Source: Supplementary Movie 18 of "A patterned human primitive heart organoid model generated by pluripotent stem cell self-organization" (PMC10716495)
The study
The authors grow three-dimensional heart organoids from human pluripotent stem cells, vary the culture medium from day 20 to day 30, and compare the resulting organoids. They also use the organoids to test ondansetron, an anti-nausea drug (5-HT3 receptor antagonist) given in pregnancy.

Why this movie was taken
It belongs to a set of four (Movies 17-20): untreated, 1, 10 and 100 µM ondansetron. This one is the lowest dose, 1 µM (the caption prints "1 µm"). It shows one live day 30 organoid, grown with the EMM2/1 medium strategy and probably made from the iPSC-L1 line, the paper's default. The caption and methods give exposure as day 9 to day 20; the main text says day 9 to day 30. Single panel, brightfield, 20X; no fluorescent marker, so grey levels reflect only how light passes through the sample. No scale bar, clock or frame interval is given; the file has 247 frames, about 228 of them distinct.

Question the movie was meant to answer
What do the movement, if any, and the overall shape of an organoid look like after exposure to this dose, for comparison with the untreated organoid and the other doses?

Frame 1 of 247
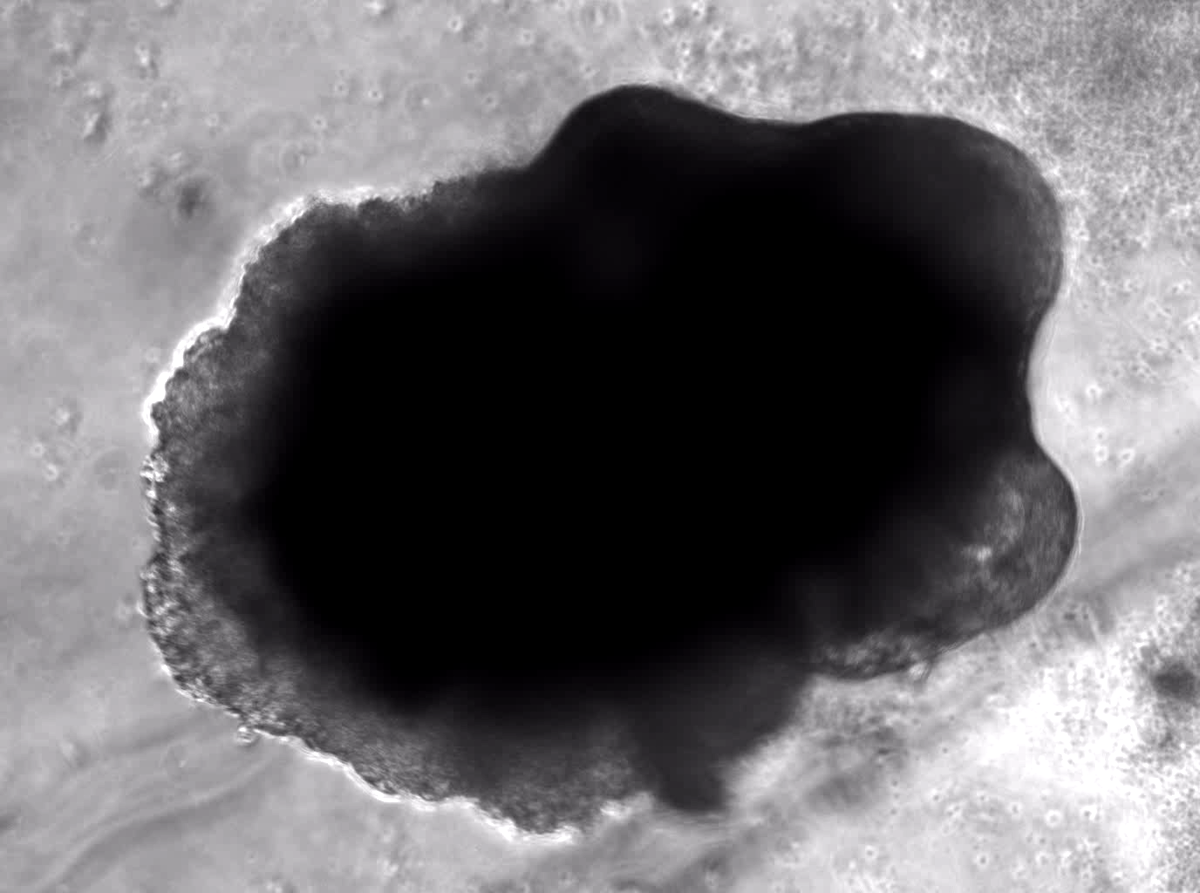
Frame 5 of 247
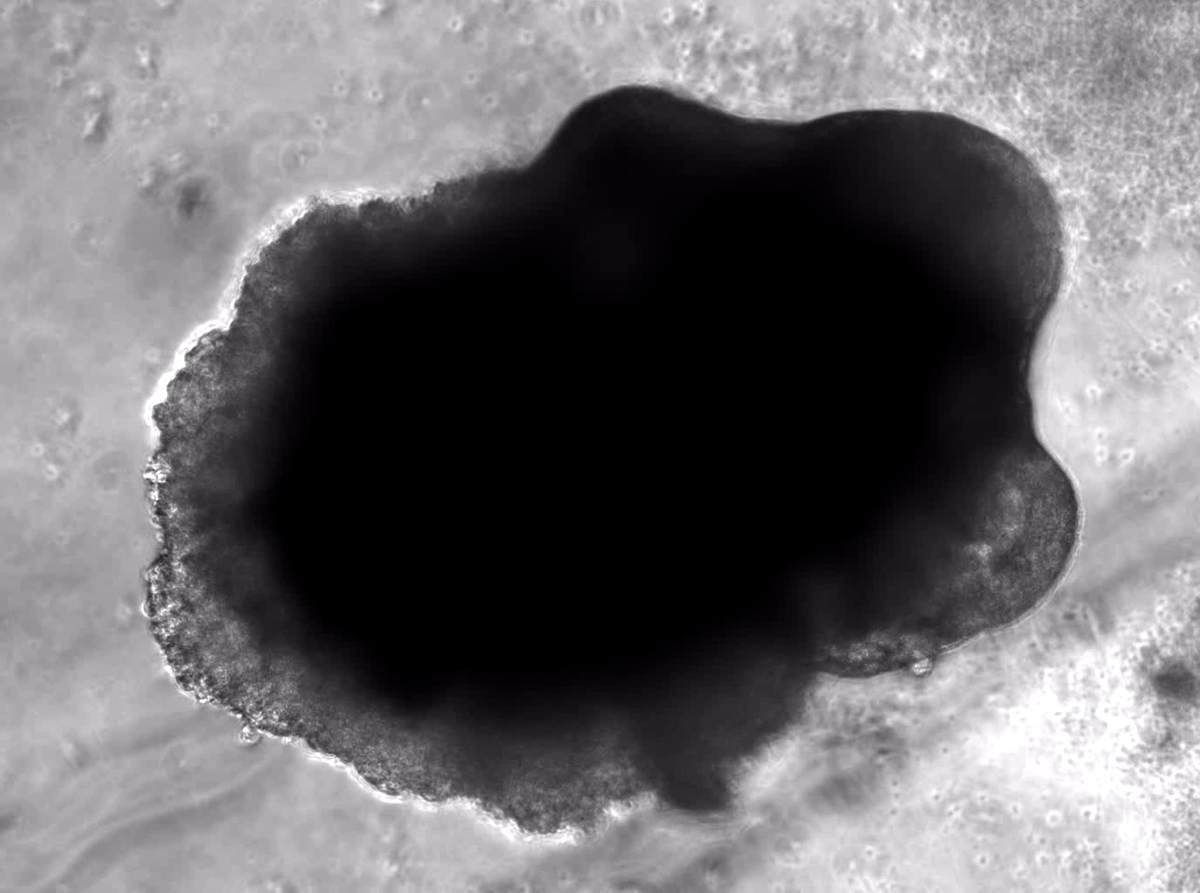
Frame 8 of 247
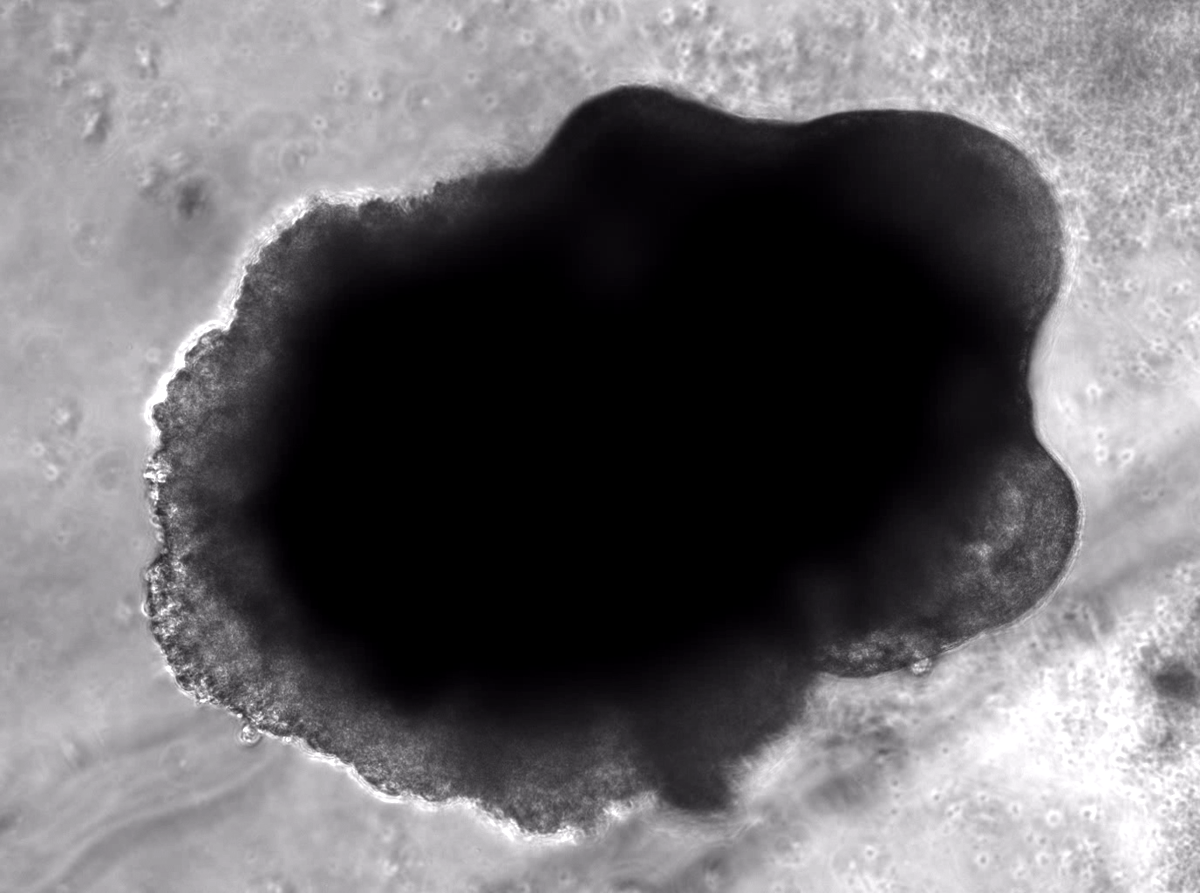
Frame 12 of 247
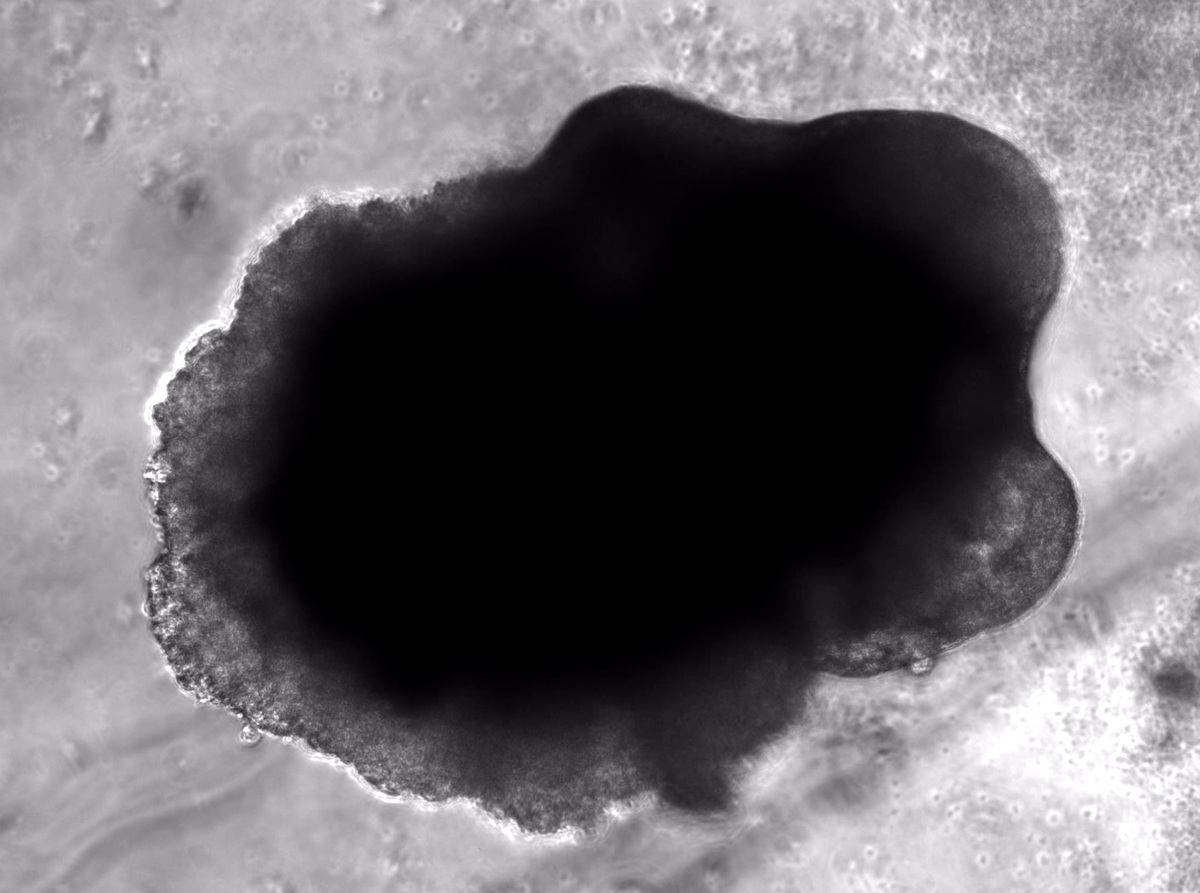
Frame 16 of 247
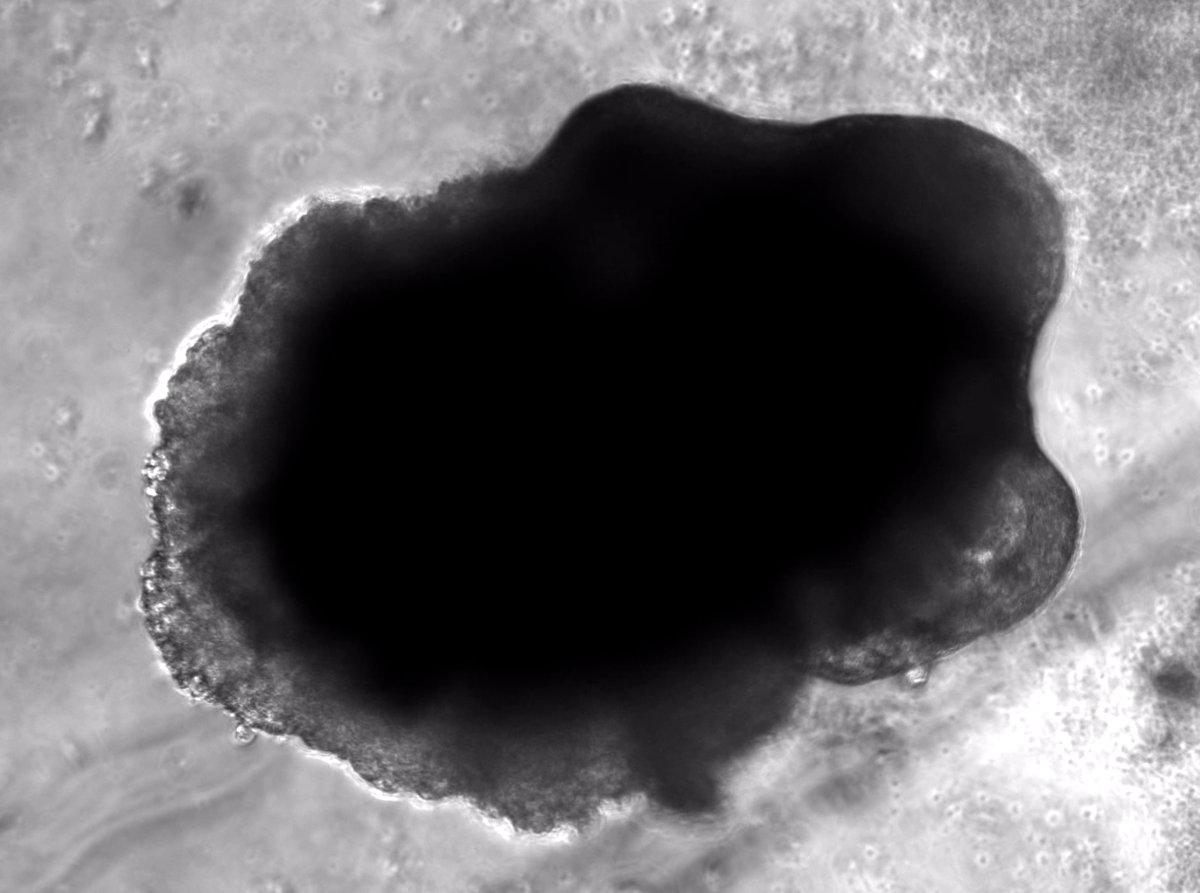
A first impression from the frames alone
Beat period lengthens in dose order across the four-movie set, with this organoid as the first step. This organoid peaks about every 15.5 file frames without a missed or extra beat. The summary's companion measurements are 12.0 frames untreated, 25.6 at 10 µM and 43-44 at 100 µM. If all movies share one frame interval, slowing is already present at the lowest dose. If exposure ended at day 20, that would be a lasting change in pacemaking tissue, such as fewer or different pacemaker-like cells or altered HCN/calcium clocks, rather than acute channel block. If the drug was present until day 30, direct ion-channel effects could explain it. With one organoid per dose, natural variation or temperature drift on the stage could give the same order by chance. The file also repeats about 19 frames, so periods should be recomputed from distinct frames.

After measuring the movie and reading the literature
Lowest drug dose: slower beat is probably chance
In four films of single lab-grown heart organoids the beats are more frames apart at each higher dose of ondansetron, but the paper's own seven-organoid measurements show slowing only at the two higher doses, so the small step at the lowest dose is most likely ordinary variation between organoids or a difference in film timing.

Two limits come first. The frame interval of these films is unknown and I found no clock in the images. Each dose has one organoid. The tests that would establish slowing at 1 µM from the films therefore cannot be run, and the nearest substitute, the paper's replicates, came out against it.

The observation itself holds in 4 of 4 films. Beats come every 11.95 file frames without drug, 15.52 at 1 µM, 25.71 at 10 µM and about 43.3 at 100 µM, the last from two intervals. Other signals agree, and every moving tile that follows the beat shows the period or a multiple of it. Repeated frames are a minor concern: none of 57 contraction frames in the 1 µM film is a near-repeat, so they look like compression of a still scene.

Contraction width is not in dose order: 2.25, 2.33, 7.10 and 4.25 frames. At 1 µM it is 1.04 or 1.24 times untreated depending on method; the extra time is mostly rest.

Fig. 8g plots beat frequency for seven organoids per dose at 100 frames per second. It is significantly lower at 10 and 100 µM. At 1 µM it is slightly higher, 1.21 against 1.09 Hz by my digitisation. The untreated organoid is the faster in only 17 of 49 pairs, and four random organoids fall in strict dose order in 26% of draws. Against my reading, a gap as large as the film's, 1.30-fold, occurs in only 4 of 49 pairs, so variation alone is not a comfortable account. Unequal timing may contribute: no single frame rate fits all four films within the plotted ranges.

Mechanism is untested here. Block of the hERG current is plausible at the higher doses: ondansetron's IC50 is 2.79 µM, and up to 3 µM did not significantly slow isolated guinea pig hearts. hERG block can slow or speed human cardiomyocytes depending on preparation. A lasting change after washout cannot be argued either way, because Methods give exposure to day 20 while the main text and the Fig. 8 and Supplementary Fig. 40 legends give day 30.

Verdict: the periods are real in file frames; slowing at 10 and 100 µM is already stated and plotted in the paper; the 1 µM 'first step' is most likely variation or timing (about 90%). Acquisition timestamps for Movies 17-20 and brightfield replicates at 1 µM would settle it.

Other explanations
1. Different frame intervals. Not excluded (about 35% that at least one film differs). For: no single frame rate puts all four films within the plotted ranges (untreated needs 11.0-16.9 fps, 100 µM at least 19.0; 0 of 2401 quartets within 10%; a check, dots digitised by eye); 10 µM against untreated differs 2.15-fold in period and 3.2-fold in width, compared with about 1.35-fold in mean plotted frequency and roughly 1.5-fold in APD90 (by eye). Against: extreme organoids or dye and temperature effects would do the same. The compression rhythm and background fluctuations gave no clock.
2. True drug slowing at 1 µM. About 7%. For: the order of the films, and the 1.30-fold gap is rare in Fig. 8g pairs. Against: Fig. 8g. Four random organoids, one per dose, are in strict dose order in 26% of all 2401 draws.
3. Lasting pacemaker change after washout at day 20. About 5%, untested. Exposure is contradictory within the paper: Methods and the movie captions say day 9 to 20; main text, Fig. 8 legend and Supplementary Fig. 40 legend say day 9 to 30. No pacemaker marker is shown for ondansetron in what I read.
4. Duplicate-frame artefact. Unlikely.
5. Stage temperature. Cannot be tested; no trend within the 1 µM film.

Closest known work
Nearest: PMC10716495 (the source, opened): slowing at 10 and 100 µM, n = 7 per dose; none at 1 µM. Left as new: only a 1 µM difference in one film, which its replicates do not support.
PMC6593233 (opened): ondansetron blocks Kv11.1/hERG, IC50 2.79 µM; up to 3 µM did not significantly change heart rate in isolated guinea pig hearts, though 3 µM prolonged QTcB (the authors note n = 5-6 and limited power). Same drug, overlapping low dose; species, adult tissue and acute exposure differ.
PMC7582727 (opened): the hERG blocker BeKm-1 slows spontaneous beating in single human iPSC cardiomyocytes, yet raises field-potential frequency in monolayers. Same channel; different drug.
PMC5835481 (search abstract only): dofetilide lowers embryonic rat heart rate by 40%. Same channel class; different drug.

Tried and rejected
Removing near-repeated frames: rejected, as they avoid contractions in the 1 µM film and follow a 30-frame rhythm, although two beats last almost as long (31 frames), so the rhythm alone is not decisive. Background fluctuation as an independent clock: cannot be calibrated. Compression rhythm as a clock: tied to the file, not time. Contraction width as a clock: untreated and 1 µM are close, 10 and 100 µM do not follow plotted APD90, and width is not APD. First tile test: flawed by constant black tiles, repeated correctly. Fig. 8g dots were digitised by eye, with an error of perhaps 0.02-0.05 Hz. A fifth other movie was not opened: no other film shows ondansetron.

